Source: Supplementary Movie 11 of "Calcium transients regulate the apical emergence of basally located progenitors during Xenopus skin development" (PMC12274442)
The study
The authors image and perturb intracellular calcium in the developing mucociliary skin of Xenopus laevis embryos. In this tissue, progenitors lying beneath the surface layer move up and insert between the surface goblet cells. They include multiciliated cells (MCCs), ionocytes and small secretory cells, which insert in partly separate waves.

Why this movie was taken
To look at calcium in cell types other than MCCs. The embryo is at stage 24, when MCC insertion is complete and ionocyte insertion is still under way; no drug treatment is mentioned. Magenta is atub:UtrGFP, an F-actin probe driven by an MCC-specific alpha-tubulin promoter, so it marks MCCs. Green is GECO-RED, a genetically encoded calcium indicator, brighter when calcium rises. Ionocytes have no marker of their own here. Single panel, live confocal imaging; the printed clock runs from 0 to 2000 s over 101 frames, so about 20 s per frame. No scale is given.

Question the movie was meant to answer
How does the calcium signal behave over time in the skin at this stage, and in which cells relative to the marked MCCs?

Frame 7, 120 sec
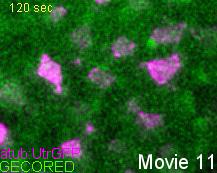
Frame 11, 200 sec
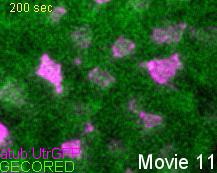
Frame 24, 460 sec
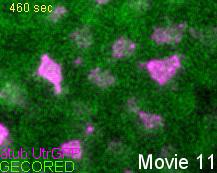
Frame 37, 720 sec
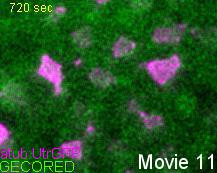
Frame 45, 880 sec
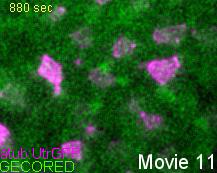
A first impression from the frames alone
The tailed MCC's tip site tends to fire with, or one frame before, distant sites and may act as a leader. My notes treat the tip as an irregular site, but its timing is suggestive. It rises at 860, 1480 and 1980 s, each 20 s before a multi-site cluster (880, 1500, 2000 s). It fires in the same frame as another site at 100, 320, 420, 560 and 960 s. It also fires without a clear partner (1280, 1360, 1860 s), and no tip rise was noted before the 1580-1600 s group. No raised signal is seen between the sites. Inference: the tip cell may be the most excitable one and respond first to a shared input, or it may release a diffusible signal. It is also the most active site, so chance and choosing the pattern after the fact could explain the lead.

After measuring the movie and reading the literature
No clear leader among skin calcium flashes
In one movie of frog embryo skin, a spot beside a ciliated cell flashed with calcium eleven times, but its flashes were not reliably followed or accompanied by flashes at distant spots, so the idea that it leads them is not supported.

While new cells are still inserting into frog embryonic skin, small unmarked cells beside multiciliated cells (MCCs) flash with calcium. The first reader proposed that one of them, at the upper tip of a tailed MCC, fires with or just before distant cells and may lead them. Deciding this needs new embryos and faster imaging, which cannot be had here; what follows rests on one movie and four large clusters.

The tip pulses are real: 11 in 101 frames, seen as a green patch outside the magenta cell, with almost no drift. Two of the three headline leads are present (860 and 1480 s). The third is misread: at 1980 s the tip is at baseline, and it fires at 2000 s together with other sites. The tip is silent around 1580-1600 s, and two listed co-firings are below threshold.

Against circular shifts, 6 of 11 tip pulses have a partner in the same or next frame, where 5.5 are expected. Eight of 11 are followed by nothing. The excess one frame later, 9 against 5.0, is not significant (p=0.13) and becomes 2 against 4.3 without the two chosen clusters. A strong leader would be detected, a weak one often missed. One result goes the other way: the tip precedes or accompanies 3 of 4 large clusters (p=0.030), though this test was chosen after seeing the data, and for preceding alone it is 2 of 4 (p=0.079). A lead is therefore not supported, and occasional participation is not excluded.

The sites as a group share frames more than independent cells should: 31 pairs against 14.2, and 24 against 9.1 without the tip. This is fragile. Two of the four cluster frames, 81 and 101, coincide with slight field-wide brightening; without them, and without a site chosen from frame 45, p is 0.036-0.052, and without frame 45 as well it is 0.11-0.29. Movie 1 shows no significant excess and Movie 8's control half does, both with weak detection. What would cause shared firing was not tested.

The paper uses Movie 11 only to show that presumed ionocytes have transients, and calls stage 19 MCC transients asynchronous; no figure viewed plots timing between cells. The nearest opened study describes MCC bursts as stochastic. The leader claim scores low: an active cell and clusters chosen in retrospect are enough to explain it.

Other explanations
1. Tip is one of several cells responding to a shared input, with no causal lead (about 25%). For: 3 of 4 large clusters preceded or accompanied by the tip (p=0.030); excess same-frame pairs among the other sites too. Against: tip at lag 0 is not in excess (7 vs 5.1, p=0.25), whereas elongated, M, R2 and K are (p 0.01-0.02); tip silent at frames 80-81.
2. Tip releases a signal that triggers distant cells (about 5%). For: frames 44->45 and 75->76. Against: 8 of 11 tip pulses have no follower in the next frame; one cluster occurs with the tip silent; strong leaders would be detected.
3. Focus or optical change as a source of the shared frames (about 30% for part of the clustering; a separate question from the lead). For: off-site green up 1.09 grey levels (3 SD, edge baseline) at frame 101 and 0.49 at 81, magenta up 1.02 (1.9 SD) at 81 and 0.75 (1.4 SD) at 45; the excess falls to p=0.036-0.052 without frames 81 and 101. Against: changes are about 1 grey level, frame 76 shows none, random points give no pairs, although they have only 5-8 events and so little power.
4. Drift, repeated frames or noise making the pulses (under 3%): 41 positive vs 1 negative peak at threshold 5.5.

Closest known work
Nearest opened: PMC11942550 (passages): calcium bursts in Xenopus MCCs and occasionally other intercalating cells, stochastic in individual MCCs. Same tissue and kind of signal; the passages read contain no cross-cell timing analysis. Fits a no-leader reading.
PMC12274442 (source, passages): same movie; asynchronous transients stated for stage 19 MCCs, no test at stage 24.
PMC10918254 (passages): calcium waves spreading from wounded cells in Xenopus embryos; wound-driven, earlier stages.
PMC10140546 (not opened): coordinated calcium signalling in mouse basal epidermis, G2 cells needed for normal levels.
PMC11032476 (not opened) and PMC5317010 (not opened): calcium communities and local spikes or waves in Drosophila.
Left as new: nothing for the leader; only a tentative same-frame excess among 8 sites in one movie, not found in the six searches.

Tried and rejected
Tip leading at lags -2 to +2 and a continuous lagged correlation: no excess (0.05 at +1, 0.12 at +2, null 95% 0.19). Every other site as leader: S at lag -2 p=0.01 and elongated 0/+1 p=0.03 are unremarkable among about 40 tests per threshold. Tip as a clock: intervals 16, 7, 10, 5, 7, 7, 7, 4, 6, 26 frames, CV 0.43 without the last, not claimed. Unselected detection of sites supports same-frame excess (p<=0.0003 at thresholds 4.5-5.5, 0.0007 at 6.5), but without the last frame it is <0.001, 0.012, 0.034 and 0.068. First Movie 1 run (p=0.000) discarded: driven by opening frames, nearly as many negative peaks; rerun in a check not significant. First detection missed frame 101 through baseline padding; corrected in checks.

